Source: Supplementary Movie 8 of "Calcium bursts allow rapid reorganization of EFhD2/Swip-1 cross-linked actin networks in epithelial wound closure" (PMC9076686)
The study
The authors study EFhD2/Swip-1, an actin-binding protein with calcium-binding EF-hands, in Drosophila macrophages and pupal epidermis, in mouse melanoma cells, and with purified proteins in vitro.

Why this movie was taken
It belongs to the in vitro tests of the purified protein; there are no cells. Rabbit skeletal muscle actin, 10% labelled with ATTO488 (shown in grey), polymerises from monomers in a flow chamber and is imaged by TIRF microscopy, so single filaments and larger structures near the glass are seen. Unlabelled human EFhD2 is present at 0.1 µM in both panels. Left: 0.75 µM actin without calcium (-Ca2+; the buffer contains EGTA). Right: 1.5 µM actin with calcium (+Ca2+; 1 mM CaCl2). More actin was used with calcium because actin assembles more slowly in that condition. The printed clock is min:sec and runs from 00:00 to 19:21, about 9 s per frame over 130 frames. Scale bar 15 µm.

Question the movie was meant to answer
How do growing actin filaments become arranged with a low concentration of human EFhD2, and does calcium make a difference to how filaments associate with one another?

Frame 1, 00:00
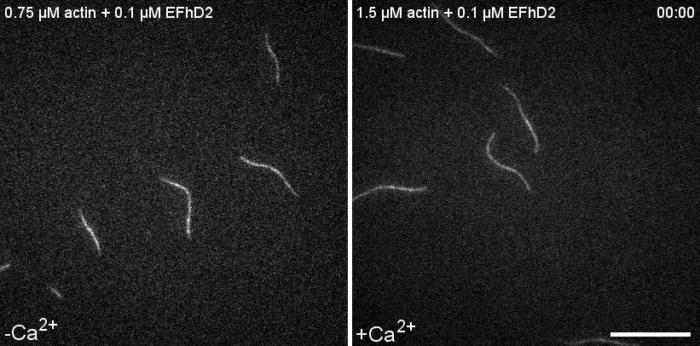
Purified actin is assembling here with no cell around it. ATP-actin monomers form nuclei, then add mostly at each filament's fast-growing barbed end, and one actin in ten carries the dye that makes filaments visible near the glass. EFhD2 is unlabelled, so its action must be read from how the filaments behave. From other work, it binds filaments and can dimerise through a coiled coil, which would let one molecule hold two filaments, while its EF-hands offer a way for calcium to tune that grip. The test is whether filaments that grow into contact slide past, cross freely, or stay together, with and without calcium.

At 00:00 both chambers are past nucleation. A handful of filaments, many about 8–15 µm long, are already present, so growth probably began minutes before the clock. They lie apart, with fairly even, single-filament-like signal and no clear bundles, so in neither condition has EFhD2 had much chance to join them. Their curves, including one sharp bend without calcium, fit a semiflexible polymer moving thermally and perhaps held at points on the surface. Similar starting densities do not show equal assembly rates, because the calcium chamber holds twice the actin.

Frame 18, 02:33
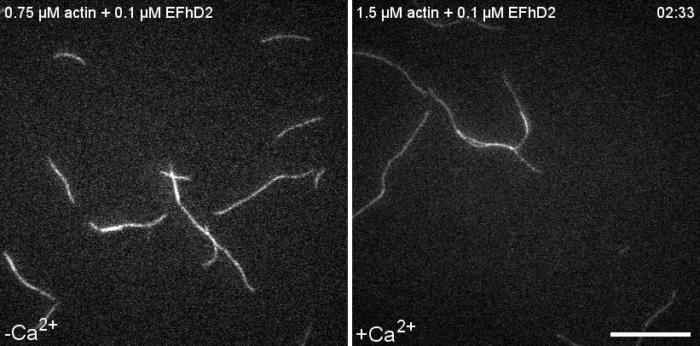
Filaments in both chambers have begun to pair, so diffusing encounters are now turning into lasting contacts. Without calcium, the bent filament meets a neighbour within the first minute, and the two align into one longer structure with a brighter stretch, as expected where two filaments lie side by side. By 02:33 a short filament crosses its upper end and a side tail splays from its lower half, so the joining is incomplete and probably rearranges. Another small bundle forms to its left.

With calcium, two growing filaments touch at 01:21, overlap by 01:39, then zip together along several micrometres while their ends stay apart. Calcium therefore does not abolish association here.

EFhD2 cross-links are the likely cause: each bond would hold the filaments close enough for the next to form. Without an EFhD2-free chamber beside these two, crowding or chance overlap could contribute. The filaments' wide wandering argues against firm surface anchoring, which I suggested earlier. The differing actin doses prevent ranking the two conditions.

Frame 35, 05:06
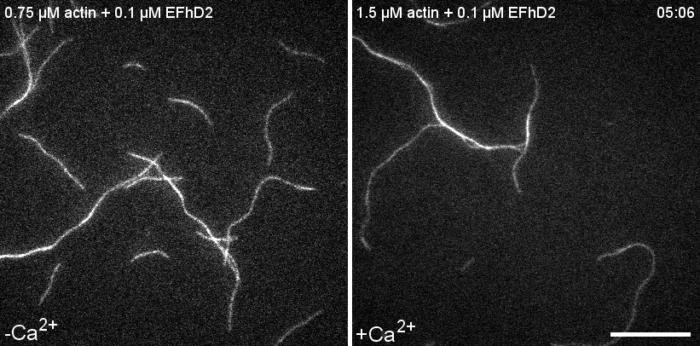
Neighbouring filaments and bundles are now linking into branched networks in both chambers, through contacts that zip up in some places and let go in others. Without calcium, the bundle beside the central one touches its upper end by 03:00, separates around 03:45–03:54, and overlaps it again by 05:06. Its far end joins another bundle between 04:12 and 04:39, while a long single filament attaches to the central bundle's lower half. There, paired filaments open into an eye near 03:54, still held on either side. So "lasting contacts" in my last note was too strong: individual EFhD2 bonds are probably sparse and breakable, and long overlaps hold because many act together.

With calcium, a third filament touches the pair at 03:09, slips off again, and from 03:36 stays as a Y-junction. A fourth overlaps the pair's upper end by 03:00 and zips along it, opening a brief eye at 03:45 that closes by 03:54, so the bright, bundled stretch lengthens. Association therefore continues with calcium, and there too a first touch can fail before a longer contact holds. Fewer separate encounters are visible, but the lower filament number alone could explain that.

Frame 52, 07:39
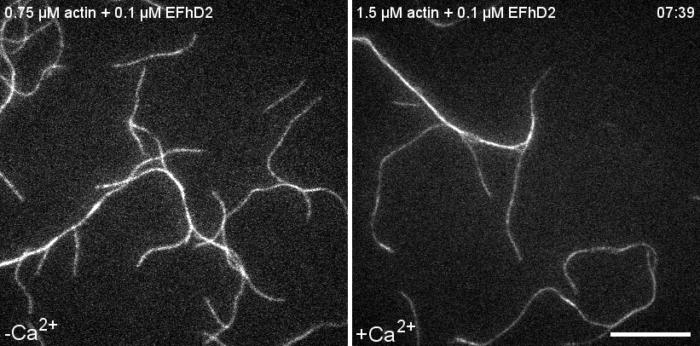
Growth is now feeding directly into bundling, as free filaments lengthen until they reach the networks and are captured. Without calcium, a filament above the centre attaches to the network's upper tip by 06:00, and one below lengthens from about 8 to 13 µm before joining its lower half by 07:21. Beneath the peak, a crossing filament's free end meets the left bundle by 06:18, enclosing a gap that narrows as the strands draw together. This suggests EFhD2 bonds form, release and re-form until longer overlaps win.

With calcium, one tail lengthens steadily from about 10 to 22 µm, near 5 µm/min. Another filament end emerges beside the Y-junction by 06:00 and extends at a similar pace. Such even growth points to polymerisation, so bundled actin can still elongate. The free filament without calcium gains about 2.6 µm/min on half the actin, so ends seem to grow in proportion to the dose. Two lower filaments join end-over-end by 06:18. The main bundle brightens and straightens, as expected if added, cross-linked filaments stiffen it. Calcium clearly permits bundling; the unequal actin doses still leave its strength uncertain.

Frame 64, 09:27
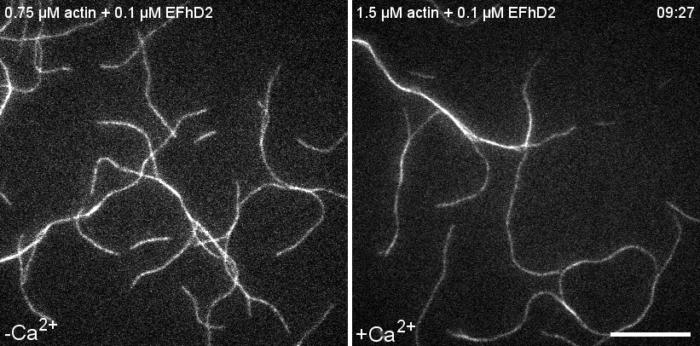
Single-filament contacts are swapping partners while the thicker bundles hold, as expected if a few sparse, breakable EFhD2 bonds secure each short contact. Without calcium, a side filament on the left bundle first pokes through to the far side, then slides or pivots back while staying attached, its free part lengthening and curving. The filament reaching down from above keeps a crossing filament at its upper end from 07:48, zips along the network's upper strand at 08:15, and has peeled off by 08:33. Its free end then catches and drops a neighbouring arm until it holds at 09:18–09:27. At the peak, two strands close together around 08:51 and splay again, so my claim that longer overlaps win was too strong.

With calcium, the long tail keeps its pace near 5 µm/min until it reaches the lower loop by 09:27, apparently linking two networks. The loop itself closed by 07:48, and the end beside the Y-junction keeps extending. A new end emerges from the main bundle's right end by 07:57 and elongates at about the same rate, so bundling leaves growing ends open. The main bundle persists here, but the sparser contacts do not show that calcium makes the links more stable.

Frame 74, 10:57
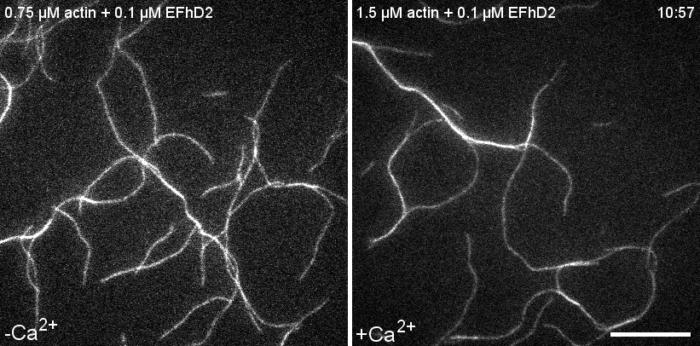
Growing tips are turning open branches into closed loops, because each captured end gives EFhD2 a second place to bridge filaments. Without calcium, the peak strand's free end meets the left bundle by 09:54 and largely stays there, while the filament above extends until it joins the upper network by 10:57. Looser contacts remain reversible: a short filament touches the lower arm, separates by 10:39 and returns, and the left side filament meets that arm's tip only briefly. The central bundle draws its strands closer together, probably as more cross-links engage.

With calcium, the end growing from beside the Y-junction is captured by the hanging filament by 10:39, and their shared tail then brightens as the two align. The long tail's overlap with the lower loop also lengthens over several micrometres, strengthening the link I had called apparent. The end projecting from the main bundle keeps growing, so bundling has not stopped assembly. Both conditions zip contacts together, though unequal actin still prevents comparing their strength.

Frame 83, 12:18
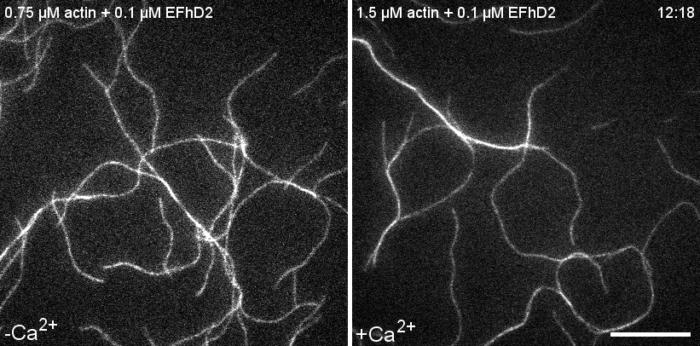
Elongation keeps delivering free ends to the networks in both chambers, and EFhD2 probably catches them through a few weak bonds that thermal bending can still break. Without calcium, a free filament arching from the central bundle's upper end swings outward, meets a side branch of the right-hand network by 11:24, and bridges to that network's junction by 12:18. The short filament below had drifted off the lower arm, but its end returns by 11:42 and stays through 12:18, so even small overlaps can hold for over half a minute.

With calcium, the tail from the main bundle's right end lengthens by several micrometres, almost reaching the lower loop. The long overlap there partly unzips from 11:06: one end peels off and curls into the loop, while the crossing point remains joined. My claim that this link was strengthening was therefore premature. Thick bundles persist while peripheral contacts remodel in both conditions, so calcium abolishes neither capture nor release.

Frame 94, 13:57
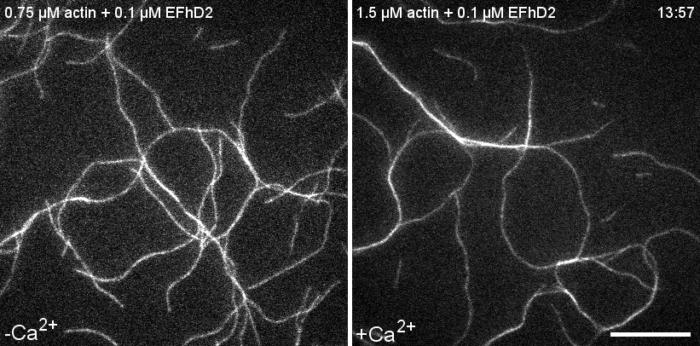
EFhD2 is probably now drawing loose filaments into bundles through two-point attachment: one captured end keeps the rest close enough to bind. Without calcium, the short filament I followed slips off the lower arm at 12:45, touches it again, and by 13:03 bridges from arm to central bundle. By 13:12 it has let go of the arm and by 13:21 both its ends have joined the bundle. By 13:57 it lies nearly parallel with only a narrow gap, so it has exchanged a weak contact for a bundle. The lower arm's tip touches the left side filament at 12:45–12:54, separates, then crosses it again from 13:30.

With calcium, the main bundle's tail reaches the lower loop by 12:36. It stays attached, closing a large ring whose junction brightens as strands overlap. The upper end of the filament hanging below the left loop meets that loop only intermittently. At the main bundle's right end, a strand lying along the tail at 13:03–13:21 splays away, and its free end projects about 4 µm at 13:39 and 8 µm by 13:57. That outpaces the roughly 5 µm/min of growing ends here, so it is peeling from its neighbour rather than only polymerising. Both capture and release continue with calcium.

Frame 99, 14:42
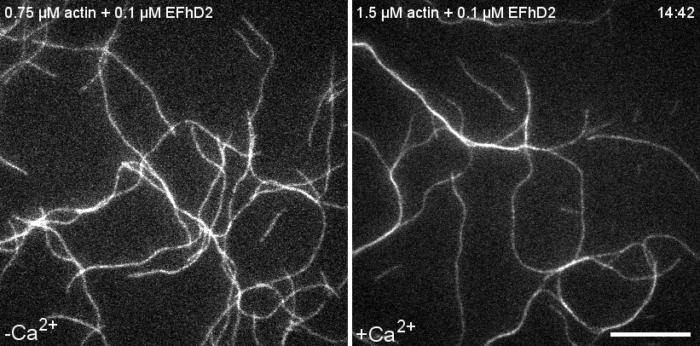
EFhD2 probably makes and loses individual bonds along each overlap, so filaments can shift their attachment without leaving the network. Without calcium, the filament lying beside the central bundle carries its upper tip across a strand of the left loop through 14:06–14:15, then swings back so its middle meets the bundle by 14:24, while its lower part bows outward. It stays held, but my statement that it had exchanged a weak contact for a bundle was premature. The left bundle's strands zip further, roughly halving the eye they enclose, while the lower arm keeps its crossing with the left side filament.

With calcium, the side tail meets a long free filament at about 14:15–14:24 and retains it through 14:42, extending the network outward. A short end on the main bundle also reaches the bundle's upright branch by 14:33 and stays. The main bundle and large ring persist, so calcium still permits new captures alongside stable thick links.

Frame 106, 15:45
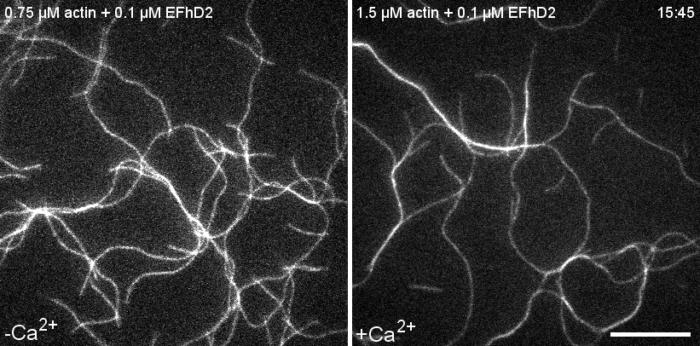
EFhD2 bonds now appear to hold some crossings while letting the filaments around them swing. Without calcium, the lower arm stays joined to the left side filament throughout, a contact kept since 13:57, so my picture of these thin crossings as brief was too general. By 15:36 a second strand shows below that crossing, and by 15:45 the two enclose a narrow eye. That is too sudden for polymerisation, so a paired strand probably splayed, or a filament drifted into the thin illuminated layer. The filament with its free end below the arm swings downward but remains tethered to the central bundle.

With calcium, a loose filament beside the upright branch touches it at 15:00, comes away, then anchors its lower end on the main bundle by 15:36. By 15:45 it stands roughly alongside the branch without zipping to it. The side tail keeps the long outer filament while both swing. Capture and flexible tethering thus persist with calcium.

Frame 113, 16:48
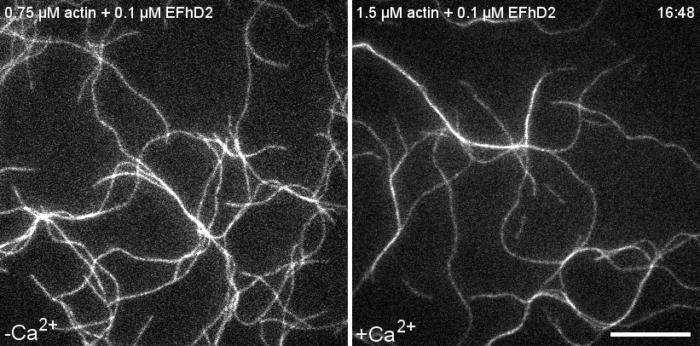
EFhD2-linked contacts are letting filaments slide and pivot while new captures close the mesh. Without calcium, the free filament tethered to the central bundle reaches the strands below the left crossing by 15:54. It remains in contact there through 16:48, although the point of contact shifts, so the swinging tether I described has become a bridge. The lower arm's tip also swings past its crossing and meets another filament at 16:39–16:48, while the narrow eye below the crossing stays open.

With calcium, the long outer filament keeps its contact with the side tail, but by 16:30–16:39 its end projects about 5 µm beyond the junction. That is too fast for growth alone, so it probably slid through, or a hidden end came into the illuminated layer. A new filament touches the one hanging below the left loop at 16:03, lets go, and from 16:12 is held by the lower loop's stem. Its free end regains the hanging filament at 16:39. From 16:21 another end grows out beneath the main bundle's right end. The main bundle and large ring persist, so calcium still allows durable bundles alongside mobile crossings.

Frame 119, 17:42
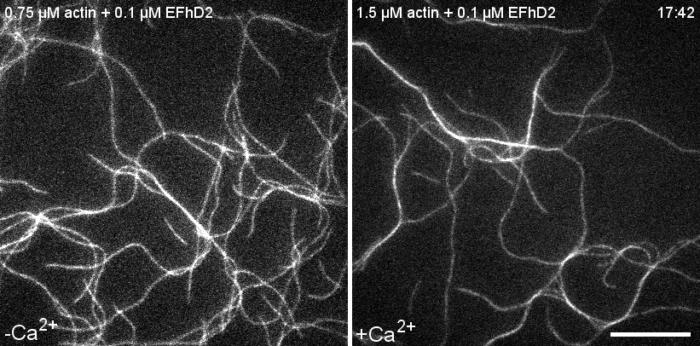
EFhD2-linked filaments are still trading loose contacts for new ones around bundles that hold, so the networks remodel mainly at their edges. Without calcium, a short filament of about 5–6 µm appears beside the lower arm by 17:24, touching it. By 17:33 it lies free, and by 17:42 it runs alongside the central bundle without joining. It may have come off the nearby strands or entered the illuminated layer. The bridge below the arm swings downward but stays joined near the bundle, whose splayed upper end pivots while the shaft holds.

With calcium, the long outer filament's end contacts the upright branch of the main bundle by 17:24 and stays, closing another loop with the side tail. The loose filament that stood beside that branch tilts toward the bundle, and strands beneath it enclose small eyes by 17:42. The lower loop's bridge to the hanging filament flickers: a small gap at 17:06–17:15, contact at 17:24–17:33, and a gap again at 17:42, as expected of a contact held by very few bonds. The end beneath the main bundle keeps growing. Calcium leaves both capture and release possible.

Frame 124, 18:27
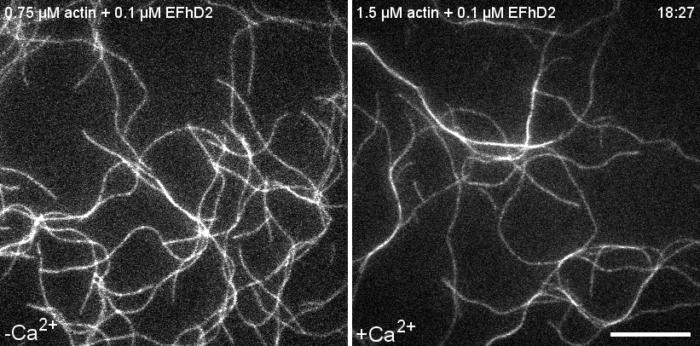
EFhD2-linked filaments keep changing attachments by pivoting on one held point until a free end finds another partner. Without calcium, the short filament that lay loose beside the central bundle is caught at its lower end by 17:51, then swings outward until it spans to the lower arm by 18:27. The strand running down to the arch above that bundle lets go around 18:09, dangles, then bends back to touch its neighbour. The lower arm's tip meets a swinging filament near 18:09 and keeps it.

With calcium, the hanging filament regains the free left end of the lower network by 17:51–18:00 and now holds it, closing that loop more firmly. A new end shoots out beneath the main bundle's right end, advancing roughly 6 µm per frame between 18:09 and 18:27. That is about eight times the pace of growing ends in this chamber, so a filament is probably peeling or sliding free. The slower end that appeared there earlier keeps lengthening toward the ring's side. The ring persists, its upper side now crossed by the fast strand. Calcium still permits both capture and release.

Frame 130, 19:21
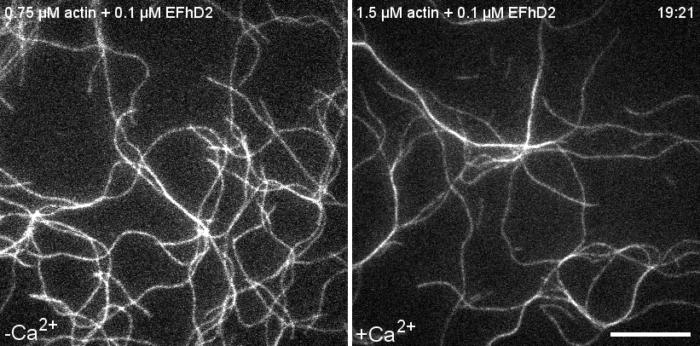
By the last frames EFhD2 is probably still catching free filaments onto bundles, and neither network has frozen. Without calcium, a filament with a loose end above the left hub drops toward the arm running to the central bundle. From 19:03 it lies along that arm and stays, a capture that zips rather than merely crosses. The strand below the hub frees its upper end around 18:45, then regains it by 18:54. The central bundle's splayed end swings onto the filament hanging from above by 19:12, linking the two.

With calcium, the strand that shot out beneath the bundle reaches the long outer filament by 18:36 and stays, so the two enclose a long eye. The separate, slower end beneath the bundle gains only about 2–3 µm, a pace polymerisation supplies, and crosses the ring's side by 19:12. The outer filament's other end has left the upright branch by 19:12.

Thus durable bundles with exchangeable edges form either way. The mesh without calcium is denser despite half the actin. Ends do not grow slowly with calcium, so fewer filaments and perhaps fewer cross-links, rather than sluggish elongation, leave that network sparser.

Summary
Actin filaments elongate from monomers, meet by thermal bending and drift, and are probably held together by unlabelled EFhD2, whose single bonds look weak but act together along an overlap. At 00:00 both chambers hold a few separate filaments. By 02:33 neighbours have paired: without calcium around the bent filament, with calcium where two filaments touch at 01:21 and zip together from about 01:39. From 05:06 to 07:39 pairs become branched networks, and free ends reach and join them. Between about 10:00 and 13:57 captured ends close loops, including the large ring with calcium (12:36). From 14:00 the thick bundles persist while thin contacts form, slip, pivot and release. By 19:21 both chambers hold bundles joined by loose, exchangeable filaments, with a denser mesh without calcium. Free filaments without calcium lengthen by about 2–3.5 µm/min, and ends with calcium by about 4.5–6.5 µm/min, steadily, as twice the actin would predict.

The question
The movie answers this partly. With 0.1 µM EFhD2, growing filaments align into bundles and link into branched, looped networks, and this happens with and without calcium (07:39, 13:57, 19:21). Calcium therefore does not prevent bundling: the main bundle persists from 07:39 to 19:21. Side-to-side linking looks weaker with calcium. Through the middle of the movie, at matched visible filament length, I counted about 7–8 branch points per 100 µm without calcium and 5–6 with it; the gap fades as filaments crowd, and overlaps count as branches too. Some thin links with calcium also flicker, such as the one to the hanging filament (16:03–17:42), though others last minutes, and contacts break without calcium too. This fits other work in which calcium makes the fly relative Swip-1's cross-links transient (PMC10070769). Individual ends elongate in proportion to actin dose, so the sparser mesh with calcium reflects fewer filaments, perhaps from slower nucleation, and perhaps fewer links. The study's actin-only fields, in other movies, also show crossings and some overlaps but no bundle as thick as these, supporting a role for EFhD2. Unequal actin doses and one field each keep the calcium difference tentative.

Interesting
1. Filaments peel or slide out of bundles. With calcium, a strand lying along the tail splayed away (13:03–13:57), and another end advanced about 6 µm per frame (18:09–18:27), roughly eight times the pace of growing ends. EFhD2 bonds may be transient enough to permit this. Moderately sure; entry into the illuminated layer is an alternative. Two-colour filaments and tracked speckles would distinguish these.

2. Several filaments converge on bright, star-like hubs, at the left without calcium (16:48, 19:21) and at the main bundle's right end with calcium. EFhD2 might concentrate there, or tangled overlaps might simply trap filaments. Low confidence; labelled EFhD2 imaged with actin, plus an EFhD2-free control, would test it.

3. Filament ends keep lengthening beyond bundles at near-constant rates, for example the tail (03:54–09:00) and the main bundle's right end (08:15–12:09), both near 5 µm/min, so EFhD2 bundling probably leaves barbed ends open. Fairly sure. Single barbed-end rates across EFhD2 doses, at equal actin with and without calcium, would show whether it slows them.

